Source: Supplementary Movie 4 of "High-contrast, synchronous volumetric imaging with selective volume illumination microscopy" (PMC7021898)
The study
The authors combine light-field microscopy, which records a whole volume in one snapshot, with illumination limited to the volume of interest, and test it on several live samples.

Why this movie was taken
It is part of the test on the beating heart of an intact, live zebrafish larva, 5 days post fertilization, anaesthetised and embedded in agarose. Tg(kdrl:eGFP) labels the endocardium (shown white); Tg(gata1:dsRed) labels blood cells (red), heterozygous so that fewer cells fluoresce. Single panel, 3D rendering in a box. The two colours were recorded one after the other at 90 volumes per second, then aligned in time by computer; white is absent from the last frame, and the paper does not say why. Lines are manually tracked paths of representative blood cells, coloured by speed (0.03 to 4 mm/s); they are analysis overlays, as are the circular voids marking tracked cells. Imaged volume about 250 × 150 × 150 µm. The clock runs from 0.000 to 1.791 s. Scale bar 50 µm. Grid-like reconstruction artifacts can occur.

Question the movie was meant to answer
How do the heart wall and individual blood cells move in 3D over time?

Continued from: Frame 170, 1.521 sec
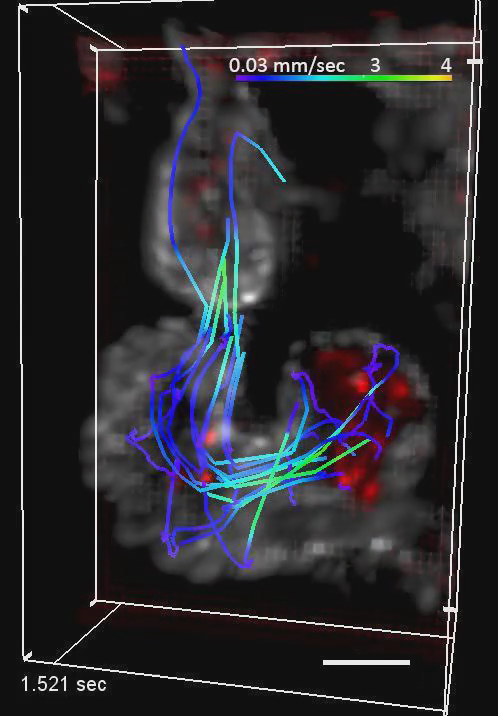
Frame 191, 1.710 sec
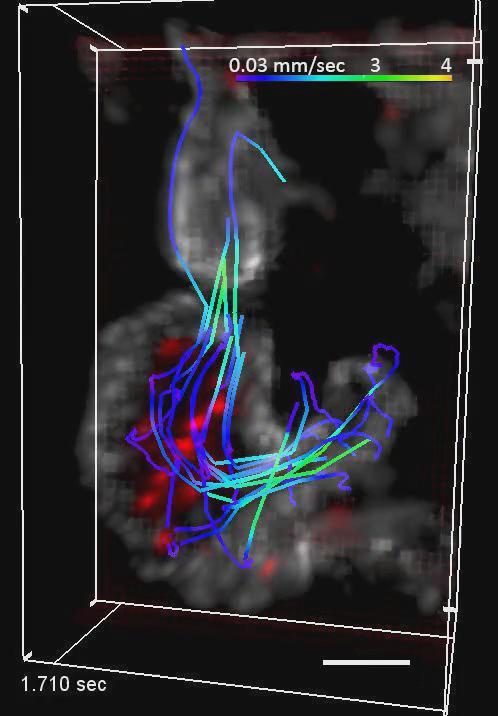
The heart fills its ventricle for the fourth time, again with relaxation first and atrial contraction second, and one tracked cell now times the first stage. It sits near the canal at 1.584 s and has reached the ventricular recess by 1.620 s, some 40 µm away in projection, so it averaged about 1.2 mm/s while the atrial lining was still wide. Falling ventricular pressure probably drew it in. In the recess it slows to about 0.4 mm/s and then below 0.3 mm/s, as expected when a jet spreads and loses momentum.

Atrial systole follows. Labelled cells have cleared the atrium by 1.683 s, before the lining finishes closing at about 1.71 s and only about 0.46 s after the previous clearance, against 0.49 s before. In this beat the cells therefore run some 30 ms ahead of the replayed wall, enough to exaggerate the passive stage but too little to account for all of it.

Bright cells accumulate in the widening ventricle. The bulbus narrows, its base finishes withdrawing, and faint labelled signal shifts toward the aorta, consistent with elastic recoil sustaining outflow. Venous-side cells slow from about 0.4 to 0.2 mm/s or less, probably held back by atrial pressure.

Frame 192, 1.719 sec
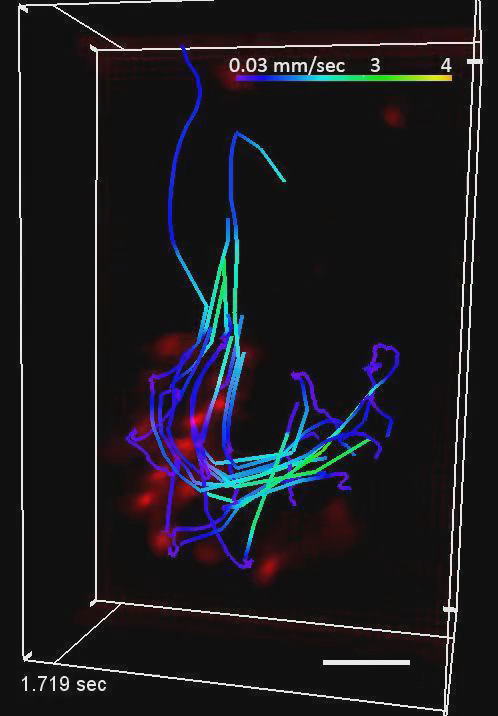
The ventricle has taken its fourth filling and passes into the pre-ejection hold. Its bright cells, from the outer curvature to those nearer the outlet, shift by no more than about 2 µm in 9 ms, roughly 0.2 mm/s or less. Most of the filling jet's momentum has therefore gone, and none of these cells enters the neck or bulbus. No distinct labelled cell remains in the atrial interior, as expected once atrial systole has emptied it. Conduction delay or early tension behind shut valves probably explains the stillness.

The endocardial signal is missing, so neither wall nor valves can be judged. Faint cells now clearer in the ventricular recess, beside the outlet and on the venous side were probably masked before, and show no clear advance.

The state resembles 1.233 s, one beat of about 0.48 s earlier, though without the small shift toward the outlet seen then. The labelled cells thus independently support a regular cycle, with ejection still to come.

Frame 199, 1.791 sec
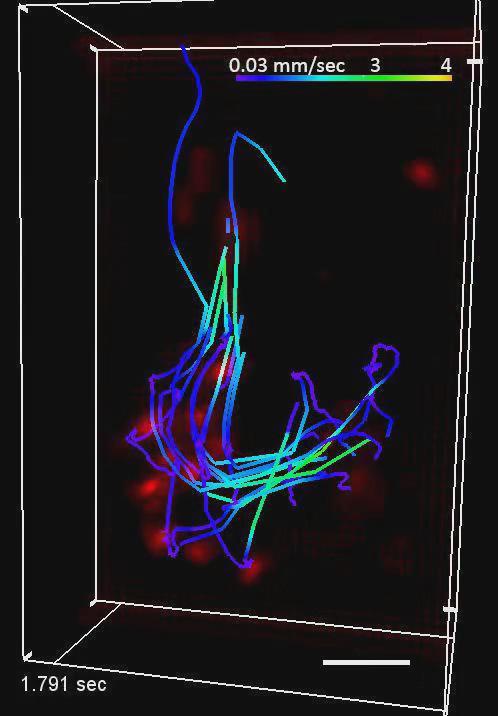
The ventricle ends its hold and ejects for the fourth time. Its labelled cells stay still until at least 1.746 s, and those nearest the outlet shift by 1.764 s. Labelled cells appear in the bulbus by 1.773 s and spread farther along it by 1.791 s. A bright mid-ventricular cell follows at about 1 mm/s, while cells at the outer curvature and recess move only a few micrometres, so blood nearest the outlet leaves first.

A cell far beyond the bulbus, nearly still during the hold, moves some 22 µm in step with ejection, roughly 0.9 mm/s. It is probably in an artery, pushed by a pressure pulse that outruns the blood cells. Faint venous-side signal also shifts toward the atrium, and labelled signal reappears in the atrium, suggesting that refilling begins.

The cells start this ejection about 0.45 s after the previous one, against about 0.49 s between the earlier ejections, and they also cleared the atrium early. This beat is therefore probably slightly shorter, a variation that a replayed wall cycle would not show. Wall motion is unseen here.

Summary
The heart works as two alternating pumps in series with an elastic outlet. The relaxing ventricle first draws in a little blood, then the atrium drives the rest through the atrioventricular canal, and the filled ventricle ejects into the bulbus. Labelled cells reach the ventricle while the atrium still looks wide (about 0.15, 0.63–0.67, 1.13 and 1.62 s), and have cleared the atrium by 0.252, 0.738, 1.224 and 1.683 s.

The filled ventricle then holds its cells nearly still for several tens of milliseconds, probably through conduction delay or tension building behind shut valves. Cells start to leave at about 0.34, 0.83, 1.31 and 1.76 s. During ejection the bulbus widens, its base moves about 15 µm toward the ventricle and the atrium begins to refill; afterwards the base moves back and the bulbus narrows, probably by elastic recoil. The cells give beats of about 0.49, 0.49 and 0.45 s. About every fourth frame repeats its predecessor, so distinct volumes are about 12 ms apart on the clock, close to the stated 90 per second; times and rates should hold to within about 6%.

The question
The movie answers this partly. The chambers move in antiphase: 0.315 s shows a wide ventricle beside a nearly closed atrium, and 0.45–0.60 s shows the reverse. Individual blood cells move in bursts, up to about 2–3 mm/s through the canal, but nearly stop in the atrium and ventricular recesses; 0.729–0.738 and 1.188–1.224 s show the jet best.

The wall evidence covers one beat, not four. At every phase the endocardium matches itself one beat later more closely than it matches the next volume, and it drops out at the same phase each time, so one recorded wall cycle is almost certainly replayed. Only the cells show beat-to-beat variation. In the fourth beat they run some 30 ms ahead of the wall. Valves are unresolved, and a single viewpoint limits judgement of depth.

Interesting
Blood advances through and beyond the bulbus between ejections. One cell covers about 45 µm of the bulbus between 1.06 and 1.16 s, and single cells move about 23 µm past its outlet near 0.28 and 1.26 s. The bulbus probably acts as an elastic reservoir, as described in other teleosts [PMC8596013]. I am moderately sure; cell identity is uncertain. Tracking flow in fish with altered bulbus elastin would test it.

Some ventricular filling precedes atrial contraction. In the endocardial signal alone, the ventricular lumen regains roughly a third of its lost projected area by about 0.57 s, a tenth of a second before the atrium collapses. The mismatch between recordings cannot explain this, though chamber rotation could. In 5-day larvae atrial contraction is reported as the main determinant of filling [PMC8771564], which fits the larger second step. My confidence is moderate. Simultaneous two-colour imaging with valve and calcium reporters would decide.

The atrium expands in two steps: its lower wall moves out as the bulbus base is pulled toward the ventricle, and its upper wall lifts only as the base returns. Ventricular shortening may tug the atrium open at first, but cannot explain the second step. The movements are clear for this one wall cycle, the suction speculative. Imaging the myocardium and venous flow together, then briefly silencing the ventricle optogenetically, would show whether refilling slows.

